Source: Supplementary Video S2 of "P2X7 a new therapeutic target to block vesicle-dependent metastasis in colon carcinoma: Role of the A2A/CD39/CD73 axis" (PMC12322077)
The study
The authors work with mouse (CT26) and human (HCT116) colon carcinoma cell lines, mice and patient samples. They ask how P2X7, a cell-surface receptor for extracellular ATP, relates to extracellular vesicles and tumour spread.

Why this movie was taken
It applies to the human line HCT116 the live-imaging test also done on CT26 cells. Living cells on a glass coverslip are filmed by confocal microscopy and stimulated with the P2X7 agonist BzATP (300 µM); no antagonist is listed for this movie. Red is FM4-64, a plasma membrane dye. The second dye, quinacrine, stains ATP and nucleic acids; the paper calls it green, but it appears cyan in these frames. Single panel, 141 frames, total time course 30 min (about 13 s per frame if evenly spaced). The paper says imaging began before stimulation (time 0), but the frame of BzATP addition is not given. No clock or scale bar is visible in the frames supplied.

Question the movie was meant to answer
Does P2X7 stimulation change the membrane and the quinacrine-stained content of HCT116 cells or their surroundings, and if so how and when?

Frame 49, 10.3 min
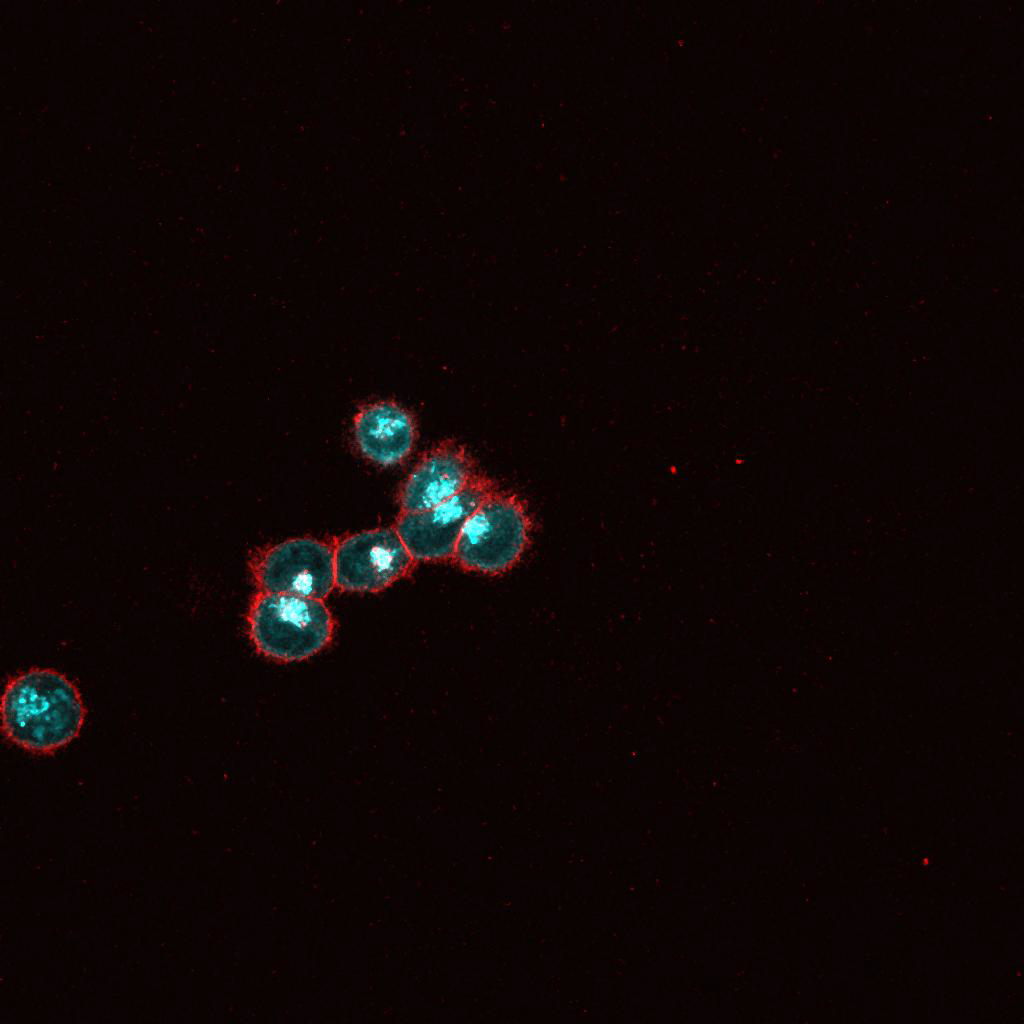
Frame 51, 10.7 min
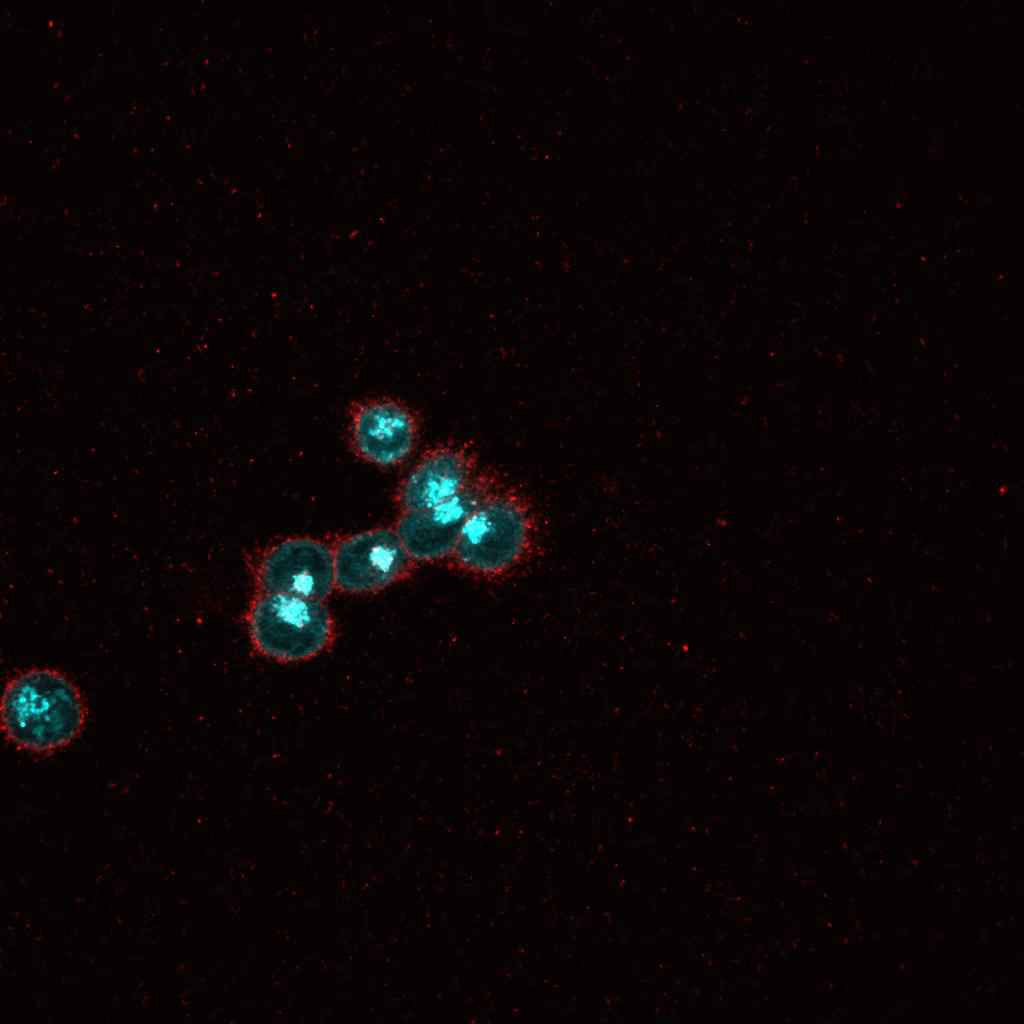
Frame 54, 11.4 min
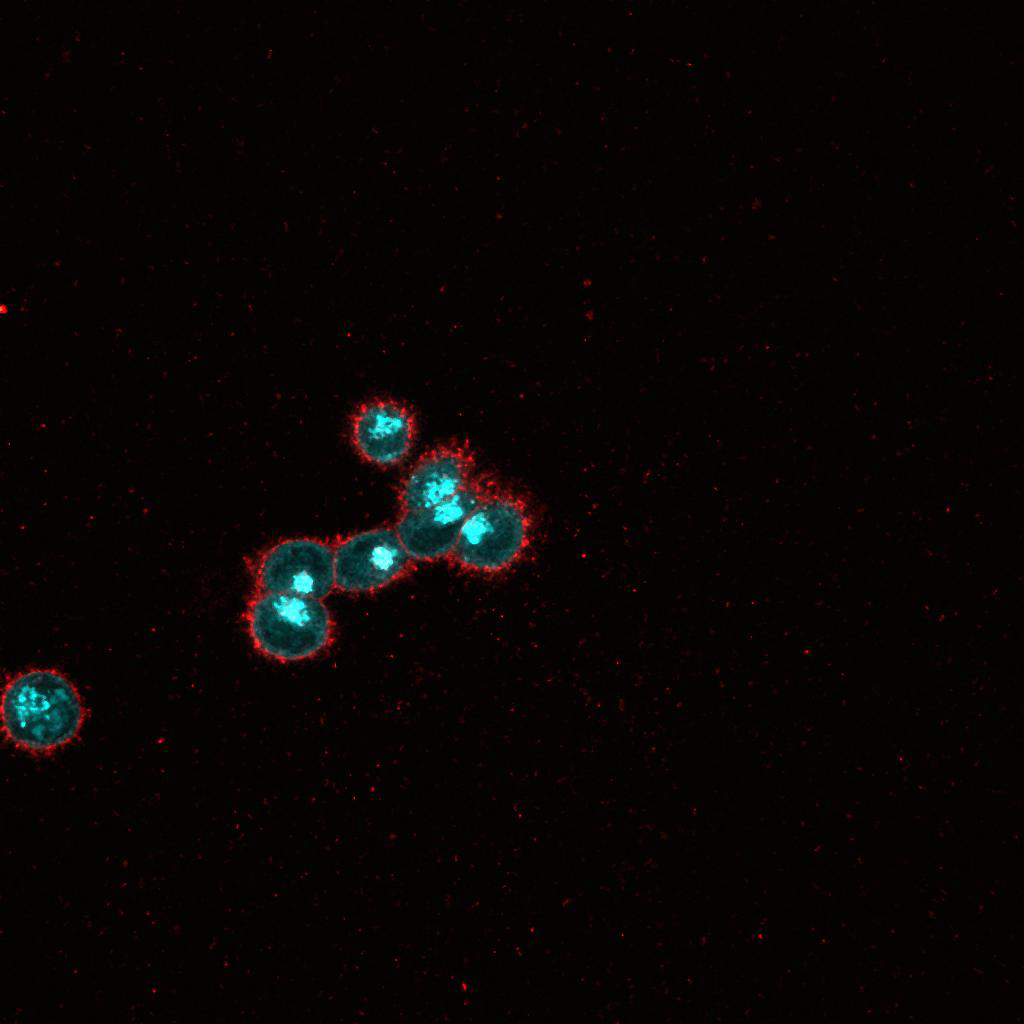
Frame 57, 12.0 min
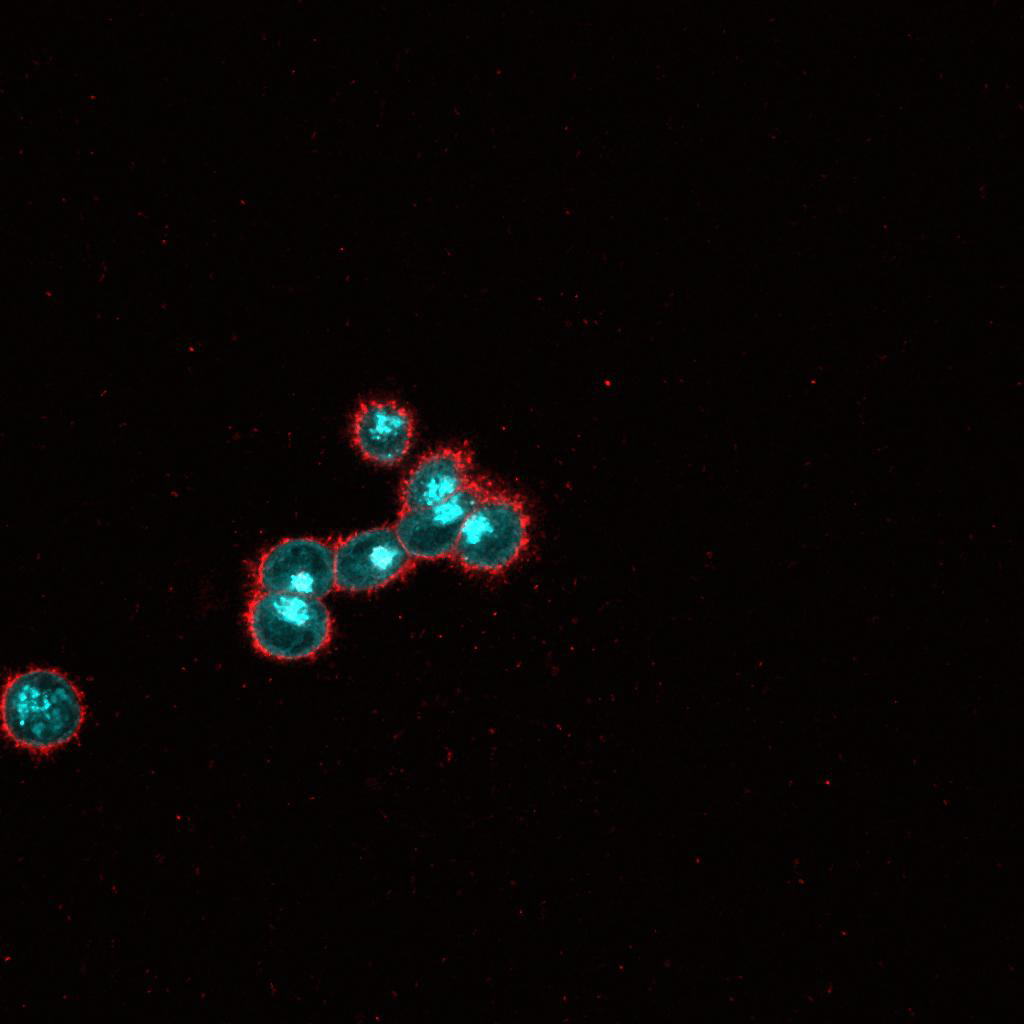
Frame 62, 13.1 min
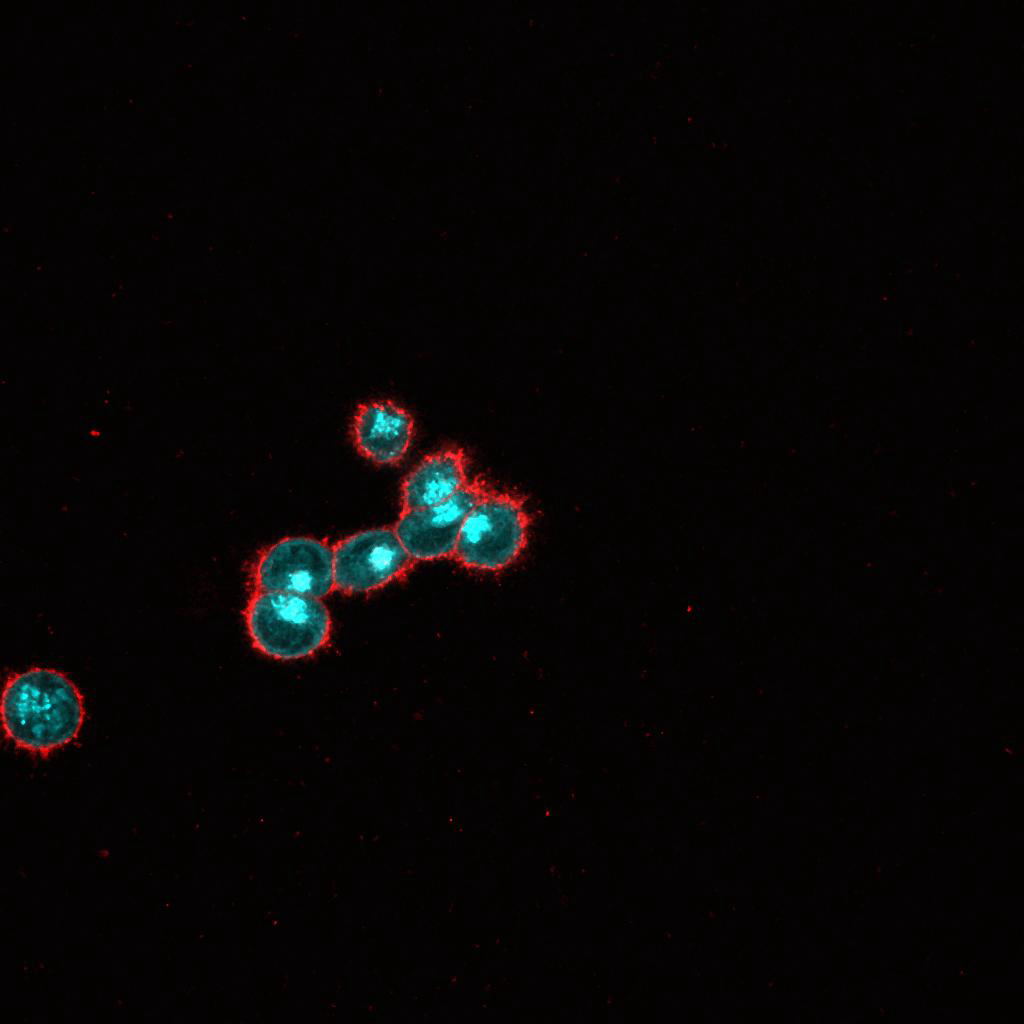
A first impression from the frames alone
FM4-64 leaves the membranes, fills the medium with particles, then returns within about three minutes. Seen: specks appear from about 9.9 min and rise sharply by 10.3-10.7 min across the whole field. Rims and contacts dim together, and both labels recover by about 13.1 min without large blebs or lysis. Known: P2X7 opening can trigger fast microvesicle shedding in other cells, and FM4-64 inserts reversibly and is cationic. Inference: quick return of label to intact surfaces suits reversible dye exchange or aggregation with anionic BzATP better than permanent loss of shed membrane. Particles are denser near cells, so a shed fraction remains possible. This is the likeliest candidate for BzATP addition and matters for any vesicle-release claim based on this dye.

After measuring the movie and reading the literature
Membrane dye leaves cells as particles, then returns
In one movie of colon cancer cells given an ATP-like drug, the membrane dye dims on all 8 cells while dye particles fill the field, then returns as the particles vanish, which suggests dye moving reversibly into clumps more than cells shedding vesicles, though the deciding cell-free test was not done.

The cause is untested: there is no cell-free mix, vehicle movie, genetic membrane marker or addition log. What can be checked is whether the dye leaves, and whether it comes back.

FM4-64 sits reversibly in the outer leaflet, so dimming can mean lost membrane or lost dye. In this HCT116 movie, off-cell specks rise from 8 to 575 between frames 47 and 51 and fall to 49 by frame 62. Free rims dim in 8 of 8 cells, to 0.53-0.77, and are back to at least 0.96 in 8 of 8 by frame 62. Four of four contacts dim too but recover more slowly, which corrects the first reader. Cells stay still, in focus and the same size. Cell red and particle red mirror each other with no lag (r = -0.85 for frame changes) and not in the late quiet window.

Shed membrane would not give its label straight back while the outline stays constant. The particles are also evenly spread near and farther from cells at onset, although a gradient of up to 2-fold develops. Faster return on free rims fits re-staining from the medium; that contacts did not also lose dye later does not fit.

In S1, quinacrine falls to 0.24-0.34 in 11 of 11 cell regions as particles appear, and returns as they go. It leaves nuclei as well, which shedding does not explain. With the P2X7 antagonist (S3), quinacrine falls to 0.08-0.14 in 13 of 16 regions; the other three lie in the vesiculated cell at upper right. So this fall occurs despite the antagonist. But in S3 it came before the small particles, the return is partial, and the particles are about eightfold fewer. The last point favours receptor-dependent release, from one movie each. In S2 quinacrine barely dips at the burst, and PKH26 rims are not steady either. The S1 and S3 results are therefore related, not repeats.

I favour reversible movement of dye into non-vesicular particles, about 62%, with BzATP as the likely partner by inference. ATP assembles with another cationic dye, and membrane dyes make vesicle-like particles. A shed fraction remains possible.

The paper calls the particles vesicles and shows two CT26 time points. I found no mention of dye return. Its counts use ATP and are not questioned here. The nearest earlier work is the melanoma assay with the same design. What is left as new is the mirrored loss and return, in one FM4-64 movie.

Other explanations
1. Mixture: mainly dye particles with a real shed fraction, about 16%. For: near-cell excess up to 2-fold, fewer particles with antagonist. Not excluded.
2. P2X7-driven vesicle shedding as the main source, about 13%. For: antagonist difference; particles carry both dyes; the paper's counts rise about 1.6-fold with ATP and fall with antagonists (Fig. 1C,E). Against: prompt return of label in 8 of 8 cells, unchanged outline, flat onset density.
3. Solution exchange bringing pre-formed particles and washing dye off, then re-staining, about 8%. For: stepwise background rise, counts shift from top to bottom rows in f48-52, multi-step changes in all three movies. Against: matched zero-lag return.
4. Focus, drift, display or compression: <1%.
A transient change in membrane affinity for FM4-64 could add to the dimming but does not itself explain particles.

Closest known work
Nearest opened: PMC8599616, same assay in melanoma with BzATP, PKH26 and quinacrine; particles called vesicles; no dye return in passages read.
PMC12322077 (opened, source): same movie, particles read as vesicles.
PMC5684115 (opened): BzATP on FM1-43-labelled BV2 cells; vesicles seen close to the surface within 1 min, not field-wide; no loss and return in passages read.
PMC12087298 (opened): PKH26 non-vesicular particles, mainly dye-protein; no BzATP.
PMC13145352 (opened): dye-only background for six dyes including FM4-64; no agonist or cells losing dye.
PMC11199595 (opened): ATP with a different cationic dye forms reversible micrometre aggregates.
Left as new: in one movie, FM4-64 leaving and re-entering membranes in mirror with a field-wide particle burst; and the quinacrine counterpart in S1. Nine searches showed no such report.

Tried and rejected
Focus, drift and saturation as cause in S2: rejected. Particles spreading from cells: flat at onset; later gradient partly field position. Particle tracking: matches equal chance in f49-54, so motion is not measurable. Addition time: f16 and f46-49 both look like additions, unresolved. Rims before contacts: not seen. PKH26 as an unchanged comparison: failed, rims vary. Particles before quinacrine loss: holds in S1, fails in S3.

